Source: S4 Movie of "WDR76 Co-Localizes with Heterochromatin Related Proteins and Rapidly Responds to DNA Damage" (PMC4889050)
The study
The authors identify proteins that co-purify with WDR76, a poorly characterised human protein, and use a laser to damage DNA in living cells while filming WDR76 and other tagged proteins.

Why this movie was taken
It is part of a set pairing WDR76 with proteins with known roles in DNA repair, here PARP1. Live human HEK293FRT cells stably express Halo-WDR76 (TMRDirect ligand; red, left panel) and transiently express CLIP-PARP1 (CLIP-Cell 505 ligand; green, middle panel); the right panel is the merge. Cells were pre-treated with Hoechst dye, which sensitises DNA to the laser. A 405-nm laser was applied in a stripe of about 1 × 9 µm across the nucleus, for about 5 s. According to the figure legend, when two cells are in view they were not damaged simultaneously; the exact laser times on the movie clock are not given. Spinning disk microscope, 40x objective, about one image per second; the printed clock runs from 0.0 to 60.7 s. Scale bar 5 µm.

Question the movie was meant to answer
Does the distribution of WDR76 or of PARP1 in the nucleus change after laser microirradiation, and if so where, when and how do the two compare?

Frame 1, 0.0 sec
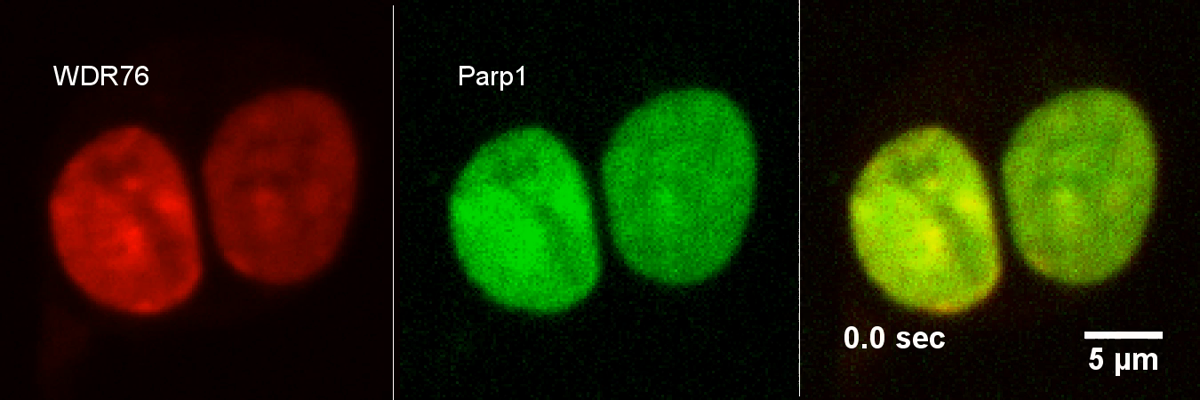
Two neighbouring HEK293 nuclei hold both proteins under study, and neither protein has yet gathered into a stripe, so this frame serves as the pre-recruitment baseline. PARP1 is an abundant nuclear enzyme. From other work, it patrols chromatin by hopping between DNA segments, reaches DNA breaks within seconds (PMC6135609) and builds poly(ADP-ribose) chains on itself and nearby proteins, which loosen chromatin and attract repair factors. WDR76 is a WD40-repeat protein, a fold that typically acts as a docking platform for other proteins. Its role is poorly defined, though it associates with chromatin and moves to nuclear foci under genotoxic stress (PMC4389229). The laser, acting on Hoechst-loaded DNA, will create a mixture of lesions along a narrow track, testing whether WDR76 moves to damage and whether it keeps pace with PARP1.

Both proteins are confined almost entirely to the nuclei and share much of their pattern: in the left-hand nucleus they are rich and poor in the same regions, including a protein-poor oblique band, perhaps a nuclear fold or excluded compartment. WDR76 differs in its sharper internal foci and in a spot at the edge of each nucleus that is not matched by PARP1, probably a separate WDR76 pool. The left-hand cell also carries more of both tagged proteins, at least in this focal plane, so each nucleus is best compared with its own starting pattern.

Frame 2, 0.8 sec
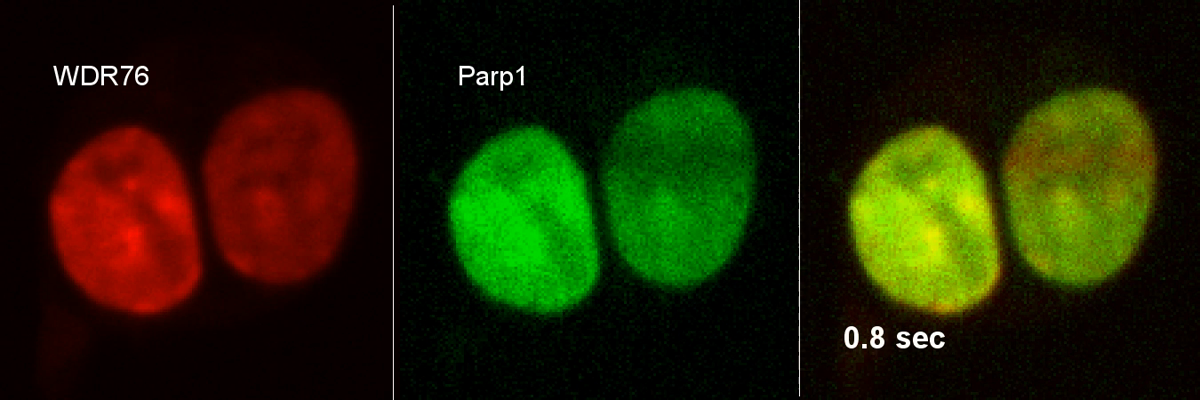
The right-hand nucleus has probably just been hit by the laser, and what shows first is loss of fluorescent PARP1, not its recruitment. PARP1 signal falls by about half in a broad band across the upper-middle of this nucleus, by about a quarter in the pole above it and by only about a tenth in the larger part below, while the neighbouring nucleus stays essentially unchanged and serves as an undamaged control. The likeliest cause is bleaching of the CLIP-505 dye by the 405-nm beam. Mobile PARP1 crossing the beam would carry the loss beyond the 1-µm stripe, fitting its known rapid diffusion, and the small pole would dim more because it holds fewer unbleached molecules. True eviction from chromatin is less likely, since the nucleus as a whole has lost about a quarter of its PARP1 signal.

WDR76 keeps its starting level and pattern in the band, so the merge shifts toward WDR76 there without any WDR76 gain. Either its TMR dye resists 405-nm light or, if the two channels are imaged in turn, its image was taken before the exposure; this frame cannot tell which. Neither protein has visibly accumulated yet. The roughly 5-s exposure exceeds this 0.8-s interval, so the clock may not count all the laser time.

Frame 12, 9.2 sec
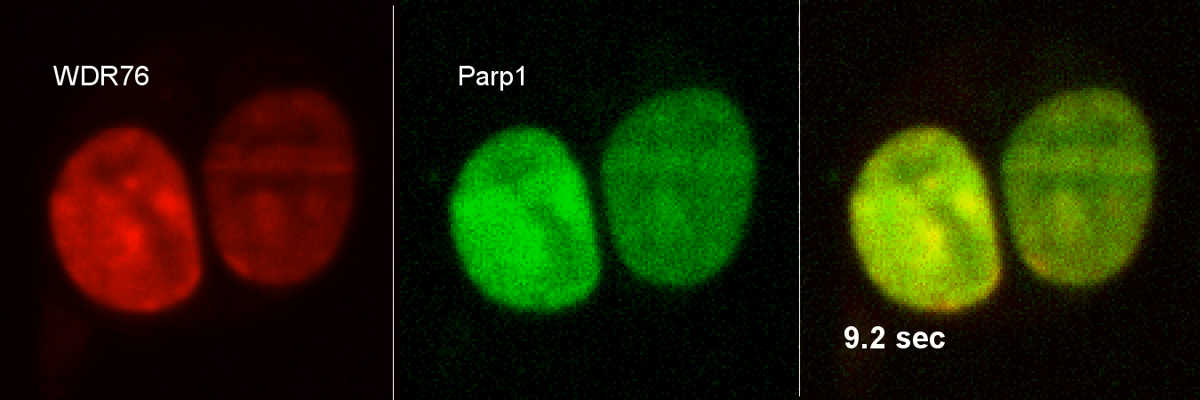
In the right-hand nucleus, both proteins are now gathering along the laser track within seconds of damage, while the neighbouring nucleus keeps its level and pattern. WDR76 shows its own loss at 1.7 s, a sharp dark line inside a dimmer band, so its dye is bleached too and its 0.8-s image was probably taken before the exposure, with PARP1's after it.

Fluorescent PARP1 refills first: half its deficit is gone by about 2 s, the band matches its surroundings by about 5 s, and from about 6-7 s it stands above them. WDR76 starts from a deeper loss and is only level with its surroundings at about 8-9 s; by 9.2 s it forms a thin line, brightest along one side of a fainter band. Bleach recovery alone would not make a track brighter than its flanks, so this supports recruitment of both. PARP1 probably binds breaks directly; WDR76 may follow poly(ADP-ribose), altered chromatin or a partner.

PARP1 therefore shows its excess about 2 s earlier, but because WDR76 lost more of its fluorescence this does not prove that it arrives later. The unhit neighbour loses almost no signal in either channel over these seconds, so dimming in the hit nucleus is not ordinary imaging bleach.

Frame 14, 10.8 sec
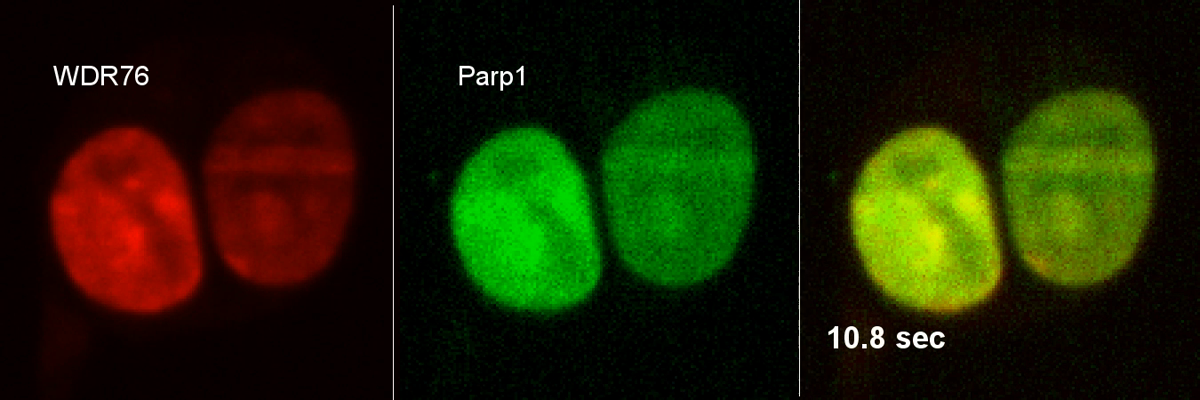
WDR76 and PARP1 are both being held at the damaged track in the right-hand nucleus, with only a small further gain over these 1.6 s. The WDR76 band beside its thin line now looks slightly fuller, and PARP1 keeps its broader, fainter stripe in the same place. This overlap fits both proteins responding to the same damaged chromatin, but does not show that they touch or that WDR76 depends on PARP1.

Darker strips still flank the track in both channels. Probably these are leftover bleaching or regions naturally poor in both proteins; local depletion by molecules moving onto the track is possible but not separable here. PARP1's low contrast need not mean weak binding: a large unbound nuclear pool, partly overexpressed, would mask the bound fraction.

The left-hand nucleus keeps its foci and oblique pale band with no new stripe, so it still serves as the control and shows no sign of having been hit.

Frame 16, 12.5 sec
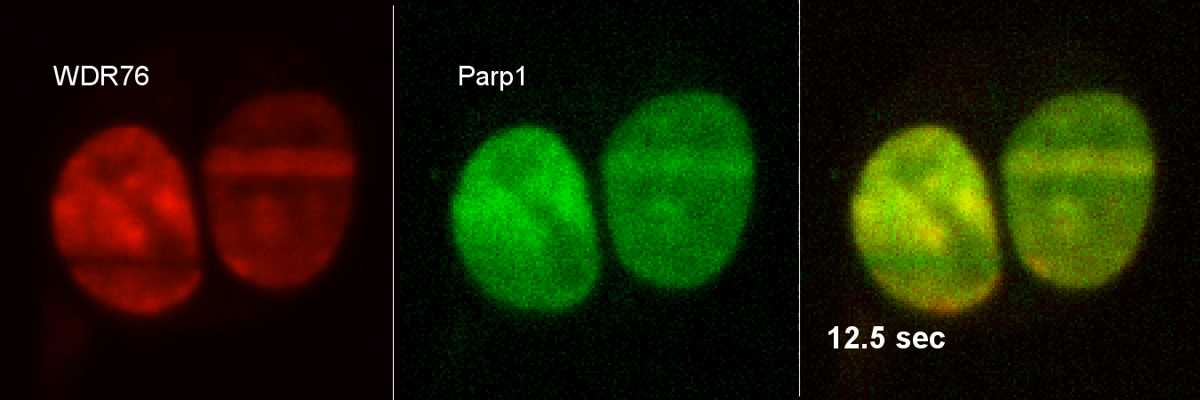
The left-hand nucleus has now been hit, so it stops being an undamaged control and becomes a second test. As in the first cell, the first sign is loss of fluorescent PARP1 at 11.6 s, before WDR76 changes; this again fits imaging WDR76 before the exposure and PARP1 after it, not PARP1 responding first. PARP1 dims across the whole lower half, probably because bleached molecules spread from the beam and mix quickly with the small pool at that pole; by 12.5 s it has begun to refill.

WDR76 drops to about half along the track, deepest in a sharp narrow line, and also loses about a quarter of its signal in the small pole below, while most of the nucleus above is little changed. Some WDR76 is therefore mobile enough to exchange through the beam during the exposure, yet the sharp line that remains suggests another fraction moves slowly. Neither protein has accumulated here yet.

In the right-hand nucleus, WDR76 jumps from a thin line in a faint band to a broad, bright stripe between 11.6 and 12.5 s, about as much as in the previous five seconds of clock time, while PARP1's stripe is only slightly clearer. The roughly 5-s exposure of the neighbour probably falls in this gap, uncounted by the clock, so the jump likely reflects continued recruitment over several seconds rather than a sudden burst.

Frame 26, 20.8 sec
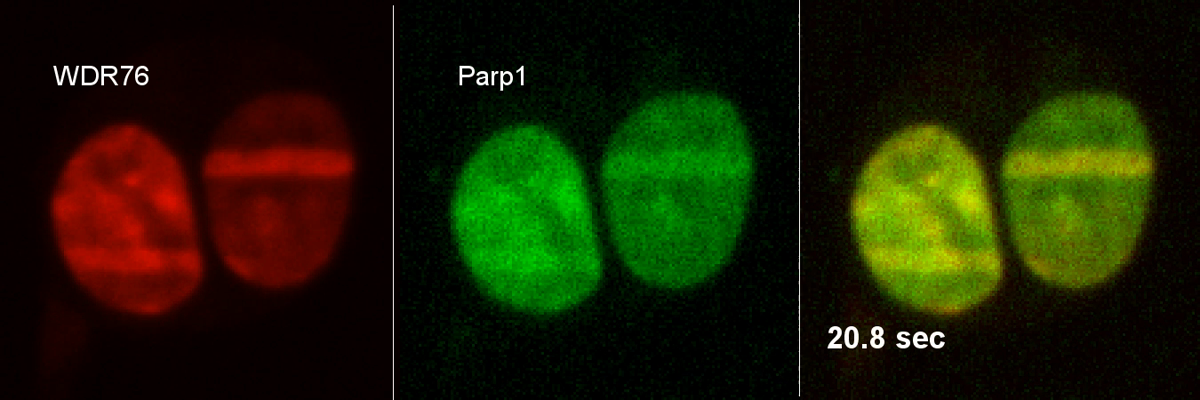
The left-hand nucleus now repeats the response of the first: WDR76 is still below its surroundings at 15 s, draws level by about 18-19 s, and stands out as a stripe at 20.8 s. Two cells hit at different times and places behaving alike makes damage-triggered recruitment of WDR76 the best explanation. PARP1 again leads: it is back to its original level relative to the flanks by about 17 s and forms a weak stripe on the same track by 20.8 s, its bound fraction probably masked by a large unbound pool.

In the right-hand nucleus WDR76 keeps accumulating, while its nucleoplasm and edge focus dim. Total WDR76 fluorescence in that nucleus changes by only about 3% over this interval, so the dimming mainly reflects protein moving onto the track. That fits a limited mobile pool being captured at the lesions.

WDR76 steps up in both nuclei together between 20.0 and 20.8 s, by as much as it gained over the previous five or six images. Because the cells were damaged at different times, a shared biological switch is unlikely; another pause in imaging that the clock does not count is more plausible, perhaps to irradiate a cell out of view, so accumulation rates should not be read from this step.

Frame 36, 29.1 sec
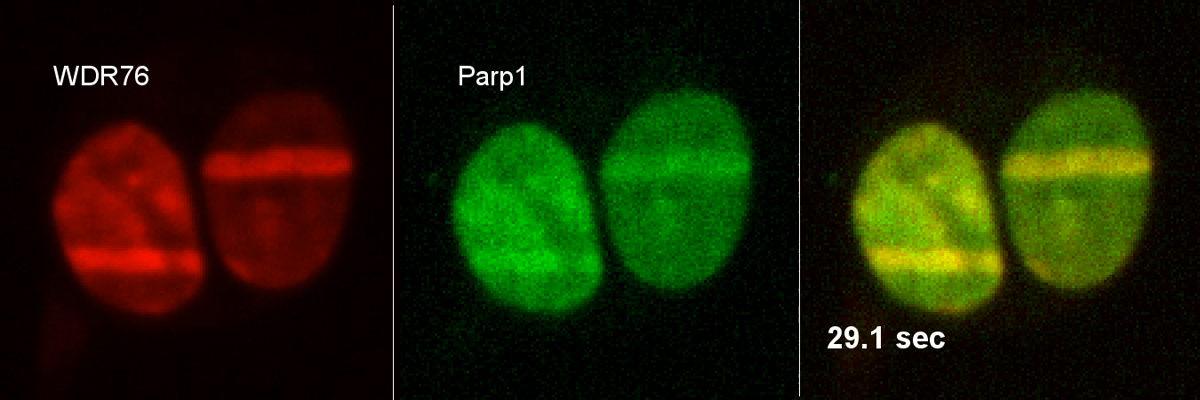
Both nuclei keep loading WDR76 onto their damaged tracks, the newer left-hand one faster. In the right-hand nucleus the stripe rises from about 2.0 to 2.4 times its surroundings over these 8 s, slowing but not at a plateau. In the left-hand nucleus it gains steadily until 24.1 s, jumps by about a tenth to 25.0 s, then gains slowly. The right-hand stripe makes a smaller jump in the same image, so this again looks like an uncounted imaging pause rather than a burst.

Meanwhile the left-hand nucleus's edge focus and parts of its nucleoplasm dim, as seen earlier in the right-hand cell, where total WDR76 fluorescence stays constant. This fits WDR76 leaving other sites and being retained at lesions, with imaging bleach a minor contributor at most. The internal foci persist, so some WDR76 remains elsewhere.

The left-hand stripe has a dim gap near the side facing the neighbour, probably where there is less damaged chromatin to bind.

PARP1 also stands out more clearly on the left-hand track, and its right-hand stripe persists without loss. Both proteins therefore remain together at damage, but WDR76 shows the stronger contrast. That difference does not establish greater binding, because unbound PARP1 may mask its stripe.

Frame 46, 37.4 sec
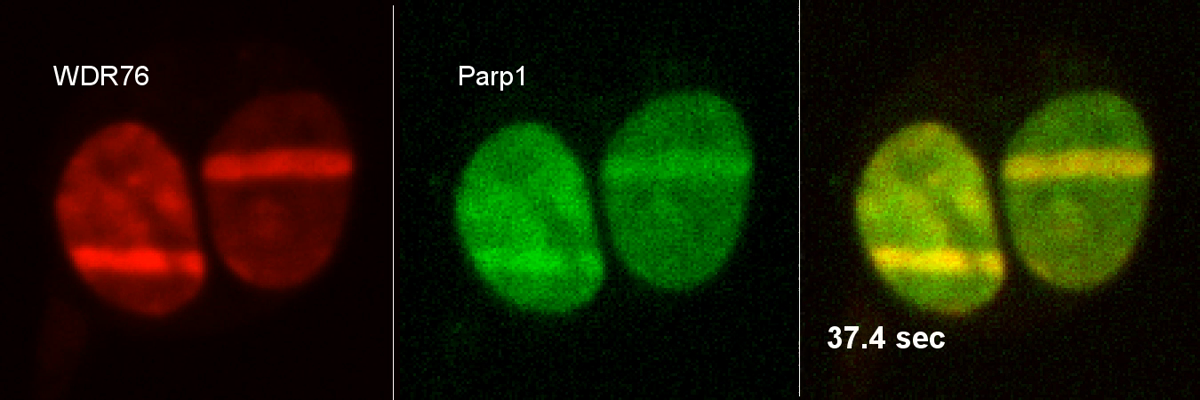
WDR76 continues to build on both damaged tracks. The right-hand stripe goes from about 2.4 to 2.7 times its surroundings, and the left-hand stripe brightens more strongly until parts of it reach the top of the display range and can no longer show a gain. A small step in both nuclei at 32.4-33.3 s probably marks another uncounted pause. The nucleoplasm and some internal foci dim as the stripes grow, which again suits capture of a limited mobile pool; total WDR76 fluorescence in the right-hand nucleus does not fall.

The dim gap in the left-hand stripe persists and lies where the oblique, protein-poor band meets the track. That strengthens the idea that little bindable chromatin is present there, rather than the gap simply filling late.

PARP1 shares the trend more weakly: its left-hand stripe brightens slightly, and its right-hand stripe holds its level, while the surrounding nucleoplasm dims a little in both nuclei. From other work, PARP1 modifies itself with poly(ADP-ribose) and exchanges at lesions within seconds (PMC7515702), so a lasting stripe means continued arrival as well as departure. There is no sign of net PARP1 release.

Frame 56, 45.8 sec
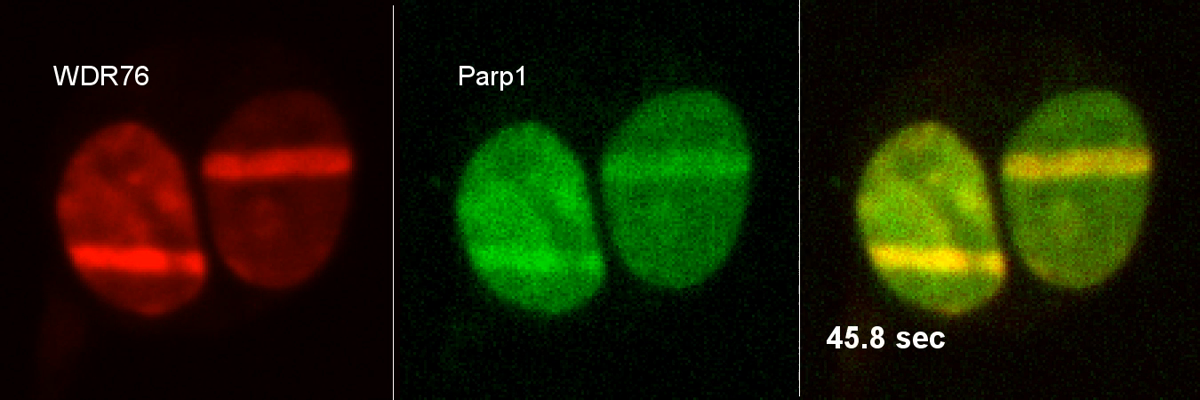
WDR76 and PARP1 both stay on the damaged tracks in the two nuclei, and loading is now slow. On the right-hand track WDR76 gains a further few per cent and climbs from about 2.7 to 2.9 times its surroundings, so this older site is approaching a plateau without having reached it. The brightest part of the left-hand stripe is at the top of the display range, so its apparent levelling cannot be trusted; the dimmer parts, the gap and the short end segment beside the neighbour, still gain about 7%. A slowing of this kind probably means that arrival and departure are coming into balance, or that binding sites or free WDR76 are running out; total intensity cannot tell these apart. Some internal WDR76 foci remain in the left-hand nucleus, so the protein has not all been drawn to damage.

PARP1 remains visible on both tracks with no progressive loss, and its right-hand stripe holds its level while the surrounding signal barely changes. Nothing here uncouples WDR76 retention from the amount of PARP1 present.

The right-hand WDR76 stripe keeps a steady width of about 1.6 µm and the dim gap on the left persists, so WDR76 stays confined to the irradiated chromatin rather than spreading along the nucleus.

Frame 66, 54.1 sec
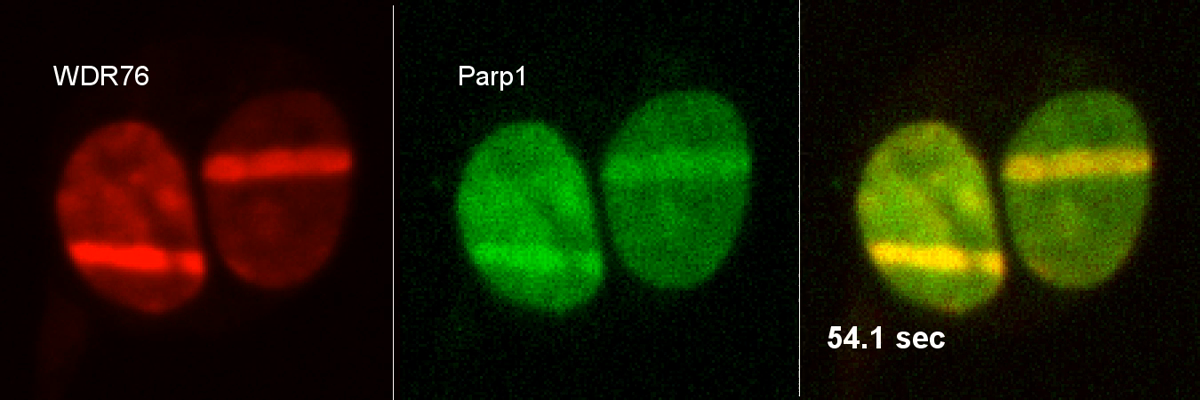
WDR76 and PARP1 remain at the damaged tracks in both nuclei, and any further change is small. The right-hand WDR76 stripe still gains about 3% while its nucleoplasm dims slightly, reaching about 3.1 times its surroundings, so the older site is now close to a plateau. The left-hand stripe is at the top of the display range along most of its length, so its steady look does not show that loading has stopped there. Both PARP1 stripes persist at low contrast, without measurable weakening.

A steady stripe does not mean that the same molecules stay put. From other work, PARP1 at laser damage is replaced with a half-time of about 5 s (PMC7515702), so these PARP1 stripes probably consist of constantly changing molecules. Whether WDR76 also exchanges is unknown; bleaching part of a stripe after it has formed would test that. The dim gap where the protein-poor oblique band crosses the left-hand track also remains, more than 40 s after that hit, which argues further against slow filling. Neither track shows dispersal, so the lesions, or the altered chromatin around them, probably still offer binding sites.

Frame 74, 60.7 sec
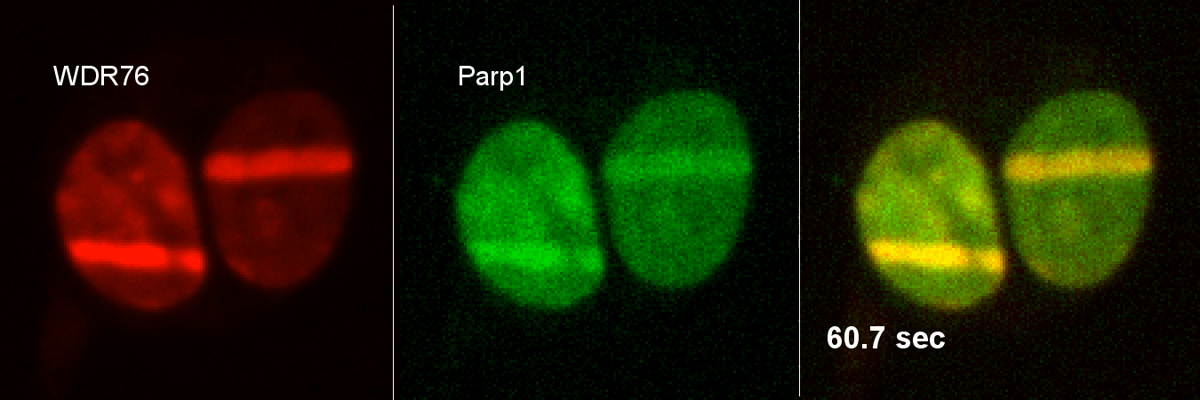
WDR76 and PARP1 are still held at both damaged tracks when the movie ends. The right-hand WDR76 stripe gains only about 1% over these last 6.6 s and does not widen, so the older site is effectively at a plateau, about three times its surroundings against one and a half times for PARP1. The left-hand WDR76 stripe stays at the top of the display range, so it shows retention but not whether loading has ended. PARP1 also thins at the left-hand gap, as expected if damaged chromatin is scarce there for both proteins.

Both proteins therefore redistribute to laser damage within seconds and stay through this recording. In the right-hand nucleus roughly a quarter of the remaining fluorescent WDR76 now sits in the stripe, and total WDR76 has hardly changed since the laser-induced loss, so the nucleoplasm has dimmed since then mainly by capture. PARP1's weaker contrast may reflect abundant unbound protein masking its bound fraction. The uncounted pauses and unequal initial bleaching prevent a firm ranking of their arrival.

Shared location does not show that PARP1 recruits WDR76; blocking poly(ADP-ribose) synthesis would test that. Net release, if it occurs, must come later than this movie shows.

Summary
PARP1 patrols chromatin and, from other work, reaches DNA breaks within seconds (PMC6135609) and builds poly(ADP-ribose) there. WDR76 has a likely docking fold and a poorly defined role. At 0.0 s both proteins fill two neighbouring nuclei without stripes. The right-hand nucleus was probably hit around 0.8 s: both proteins first lost fluorescence on the track, most likely by bleaching. PARP1 was level with its surroundings by about 5 s and above them from about 6-7 s; WDR76, bleached more deeply, was level at about 8-9 s, and both were clear by 10.8 s. The left-hand nucleus, unchanged until then, was hit around 11.6 s and repeated the sequence, with a WDR76 stripe clear by 20.8 s. WDR76 kept accumulating on the right-hand track at a falling rate and was close to a plateau only after about 50 s of clock time; the left-hand stripe reached the top of the display range, so its plateau cannot be judged. Both proteins remained on both tracks at 60.7 s. WDR76 probably binds altered chromatin, poly(ADP-ribose) or a partner there, in balance with release or limited by supply.

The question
Yes, both proteins redistribute to the irradiated track and stay there. The movie answers where clearly: compare 0.0 s with 10.8 s (first nucleus), 10.8 s with 20.8 s (second), and 45.8 and 60.7 s for persistence. The second nucleus, stripe-free until hit, is an internal control. It answers when only partly: accumulation takes seconds and PARP1's excess shows about 2 s before WDR76's in both nuclei, but unequal initial bleaching prevents a firm ranking. Simultaneous steps in both nuclei point to imaging pauses that the clock omits, so true times are longer than printed and rates cannot be measured. WDR76 ends about three times as bright as its surroundings on the right-hand track, PARP1 about one and a half times, but unbound PARP1 may hide its bound fraction, so relative binding is unresolved. Whether WDR76 needs PARP1, and when either leaves, is not answered.

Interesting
First, WDR76 dims in the nucleoplasm and at the edge foci as its stripes grow, while some internal foci persist. In the right-hand nucleus total WDR76 stays within about 3% from 12.5 to 60.7 s while the stripe comes to hold roughly a quarter of it, and the left-hand nucleus hardly dimmed before it was hit. Damage therefore probably draws on a mobile pool and leaves a tightly held one. Confidence is fairly high for the redistribution, moderate for the two pools, since each nucleus is seen in one focal plane. Bleaching foci and nucleoplasm separately would test the second point.

Second, WDR76 refilled its bleached band more slowly than PARP1 in both nuclei and kept a sharp dark line, although its signal in the small pole beside the left-hand track also fell. It may have both mobile and chromatin-bound fractions, or move in larger complexes. Confidence is low to moderate, since bleach depth differed and the channels were sampled at different moments after the laser. Bleaching each protein without damage, with dyes swapped, would test it.

Third, the left-hand stripe has a lasting gap where the protein-poor oblique band crosses it, weaker but present for PARP1. A nuclear fold or chromatin-poor region is likely (moderate confidence). Z-stacks with DNA, lamina and damage-marker staining would distinguish missing chromatin from undamaged chromatin.

